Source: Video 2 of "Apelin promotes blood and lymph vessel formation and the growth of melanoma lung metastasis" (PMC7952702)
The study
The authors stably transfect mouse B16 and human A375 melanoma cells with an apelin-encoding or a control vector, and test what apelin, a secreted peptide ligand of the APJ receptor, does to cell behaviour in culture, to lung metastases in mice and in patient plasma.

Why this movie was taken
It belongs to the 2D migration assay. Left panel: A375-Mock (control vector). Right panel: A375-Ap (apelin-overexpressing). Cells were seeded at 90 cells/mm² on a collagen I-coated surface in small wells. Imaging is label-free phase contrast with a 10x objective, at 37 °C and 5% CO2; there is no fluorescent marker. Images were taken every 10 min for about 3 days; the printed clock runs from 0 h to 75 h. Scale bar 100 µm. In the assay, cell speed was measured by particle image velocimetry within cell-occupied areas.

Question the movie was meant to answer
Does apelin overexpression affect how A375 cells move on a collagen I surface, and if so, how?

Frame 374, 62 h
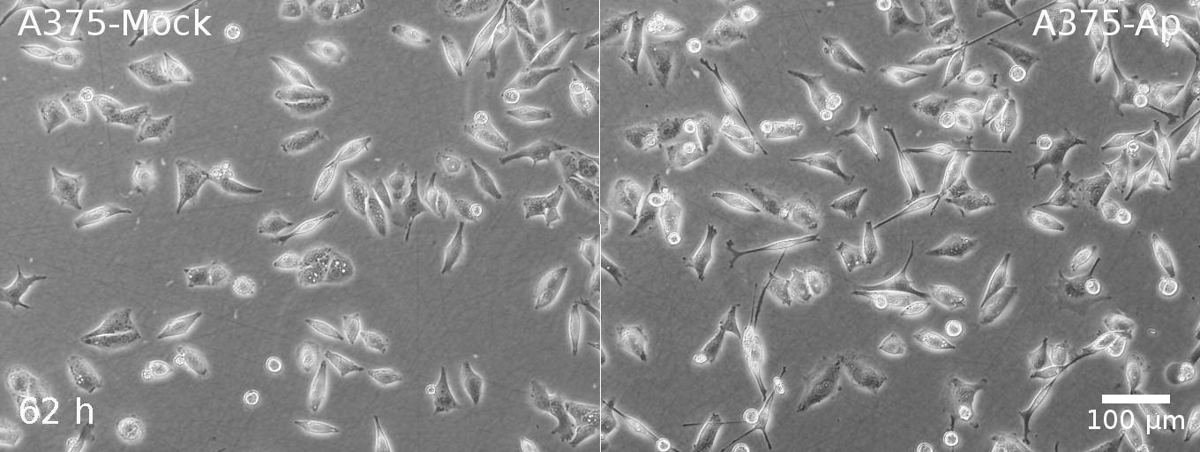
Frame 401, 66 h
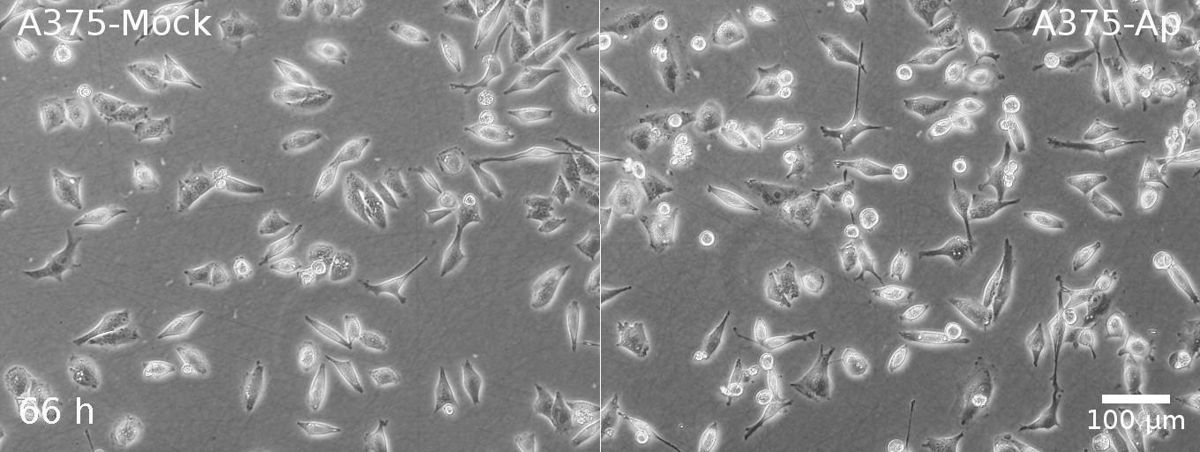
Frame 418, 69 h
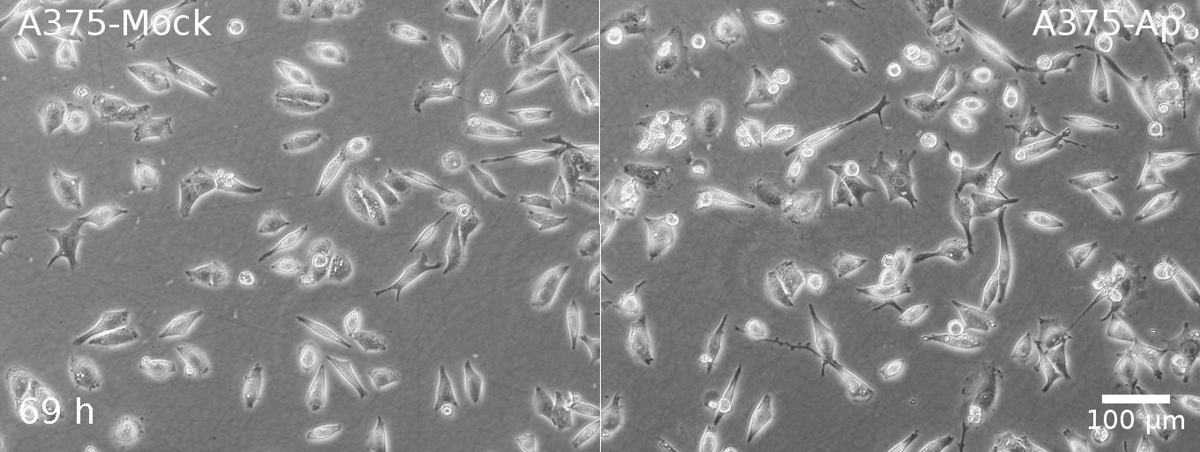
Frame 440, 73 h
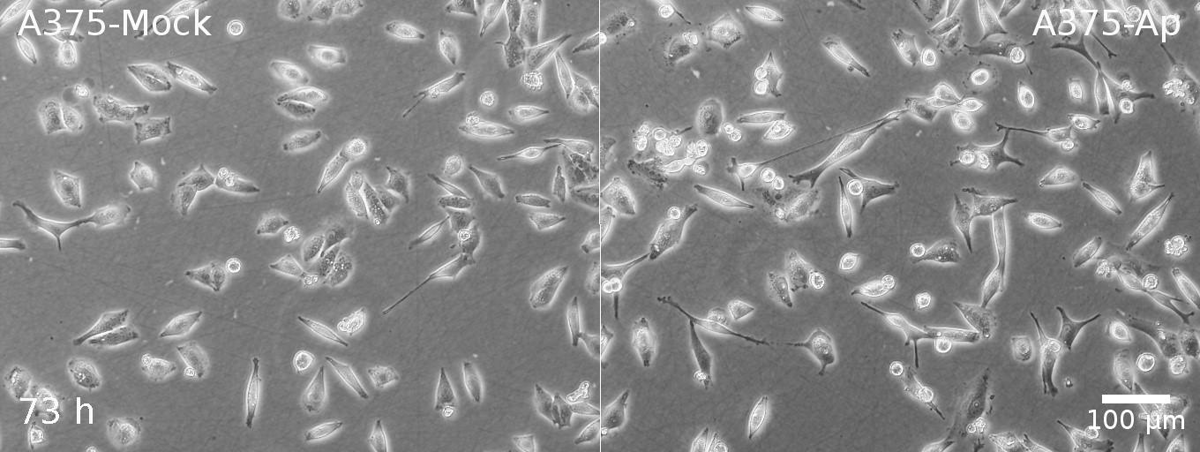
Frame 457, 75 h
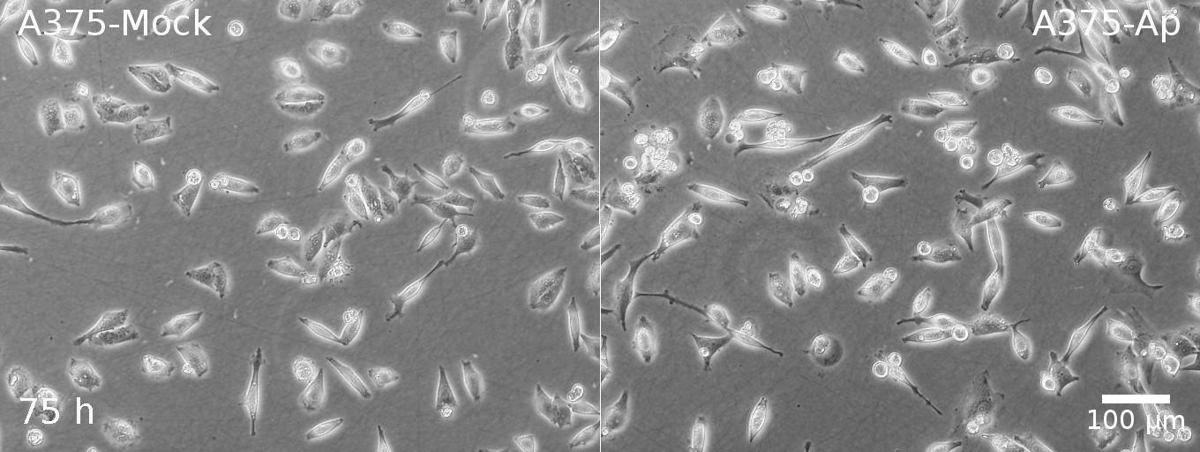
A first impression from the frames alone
Several joined Ap cells seem to collapse into a cluster of spheres within one 10-min frame. Seen: at frame 417 the site holds at least two elongated cells, one sphere and thin processes. At frame 418, one frame later, a tight cluster of about four spheres sits there, while a long process and a dark flat cell remain. By frame 430 at least one body is grainy. The notes recorded the rounding but not its speed or apparent synchrony. Established: one cell can recoil quickly when an adhesion fails. Inference: simultaneous collapse of touching cells suggests a mechanical cascade, where one release unloads or overloads neighbours sharing traction, or a small patch of collagen giving way. The five-sphere gathering near 64 h, which later gave way to spread cells, may be a slower or undersampled case of the same thing.

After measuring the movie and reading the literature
One cell snaps free; no group collapse shown
What looked like several joined melanoma cells collapsing together was one stretched cell losing its arm and breaking into blebs, beside a neighbour that was already half-rounded and a sphere that was already there, and no wider tendency of neighbouring cells to let go together was found in this movie.

Mechanism first: no force, collagen or death marker exists, and frames are 10 min apart, so a cascade cannot be tested directly. What can be tested came out against it as a general behaviour.

The first reader saw several joined apelin-expressing A375 cells become a cluster of spheres in one frame. The abrupt change is real but smaller. At frame 417 the site holds a tripolar cell with a long left arm, a compact spindle touched by another of its arms, a dark flat cell and a sphere. At 418 the left arm is gone, as one 623-px lost patch, a blebbing mass sits in the tripolar cell's place, and the spindle is round. The sphere is not new; one rides on this group from frame 386. The spindle was already short at 412-414 and scored as round at 417; the local count of round bodies rises by one. The dark cell stays spread and the thin south-west process persists until 426.

The cells then part ways. The mass stays grainy for over four hours with a dark blister late on, as in a dying cell; another body re-elongates from 427-430; the old sphere stays a sphere. The 64 h gathering is different: existing spheres are carried together by recoiling cells, with staggered rounding and respreading.

Is synchrony general? Sudden loss of cell area was found 982 times (>=200 px) in the apelin panel and 106 in the control. In the apelin panel, same-frame events 40-150 px apart were no more frequent than after time-jittering. Closer pairs merge, so I viewed the largest events by eye: of 28 with cells at or near contact, only the reported one showed two touching cells fully rounding together. In at least seven a cell snapped off a neighbour that stayed spread. Against this, frames 97 and 101 show neighbours shortening together, and a round-cell tracker gave a nominal excess that did not survive inspection.

The best reading, about 70%, is one stretched cell that lost an anchor and began blebbing, beside a half-rounded neighbour it may have tugged. Rounding after partial adhesion loss, apoptotic retraction and recoil after adhesion failure are known. The paper's text passages, Figure 1 and Supplementary Figure 2 do not report the event. These counts describe one apelin field and one control field with different cell densities, so they say nothing firm about apelin.

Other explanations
1. Mechanical cascade among touching cells: about 12%. For: the tripolar arm ends on the top cell and both change in one interval; partial two-cell changes at frames 97 and 101. Against: top cell already short from 412; dark flat cell stayed; 1 of 28 large contact events; at least seven releases left the touching neighbour spread; no excess at 40-150 px.
2. Two independent events in the same 10 min (death in one cell, ordinary rounding in the other): about 14%; not cleanly separable from the best explanation. For: single-cell snap-back within one frame is common in Ap. Mitotic rounding is less likely: no division seen from 418 to 457 in the strips.
3. A patch of collagen giving way: about 3%. Against: the south-west process and dark cell keep their footing and static marks do not shift. Collagen itself is not visible, so not excluded.
4. Imaging artefact, jump or focus change: <1%.

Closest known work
Nearest, opened by keyword: PMC10165398, Dynamics of cell rounding during detachment. Partial loss of adhesion triggers actomyosin-driven further adhesion loss and rounding in interphase cells over about 15 min; detached cells can respread. Same: release, rounding, respreading. Differs: HeLa, Accutase-induced, single cells.
PMC12528690, opened by keyword, footprint of death: apoptotic adherent cells retract, bleb and leave anchored membrane. Same: retraction with blebbing. Differs: drug-induced, annexin-marked, other cell types.
PMC6414652, opened by keyword, slingshot migration: adhesion failure gives sudden matrix recoil and translocation. Same: abrupt recoil of stretched cells. Differs: fibrous matrix, measured matrix deformation.
PMC8789724 and PMC5187944, not opened: reviews of mechanical and other signals from dying cells to neighbours.
Left as new: at most one unproven case of a dying melanoma cell pulling a touching neighbour loose. Checks gave no title describing synchronous detachment of sparse melanoma cells.

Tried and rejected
Hessian blob detector missed most spheres; template correlation failed to finish, then gave many false spheres. A trained round-body classifier missed off-centre spheres and was rerun on a dense grid. Its onset-pair statistic suggested Ap synchrony (30 px: 4 vs 1.01, p=0.020; 60 px: 11 vs 4.86, p=0.012; Mock 0 pairs), but the 11 viewed pairs were mostly elongated or compact cells misread, displaced spheres or single-cell rounding, and it does not register the 418 event as onsets. First pixel-loss run gave no output; the streaming version catches 418. Pairs under 40 px are fewer than the null (for >=200 px, 20-40 px: 9 vs 22.5), which reflects merging or exclusion and is not evidence against coupling. Mock showed an excess at 90-150 px for >=100 px patches (32 vs 16.5, p=0.003; at >=200 px 4 vs 1.4, p=0.063); unexplained, one of 24 bins, at non-touching distance. My earlier statement that only 418 showed two cells changing together was narrowed after enlarged viewing found the partial cases at 97 and 101.

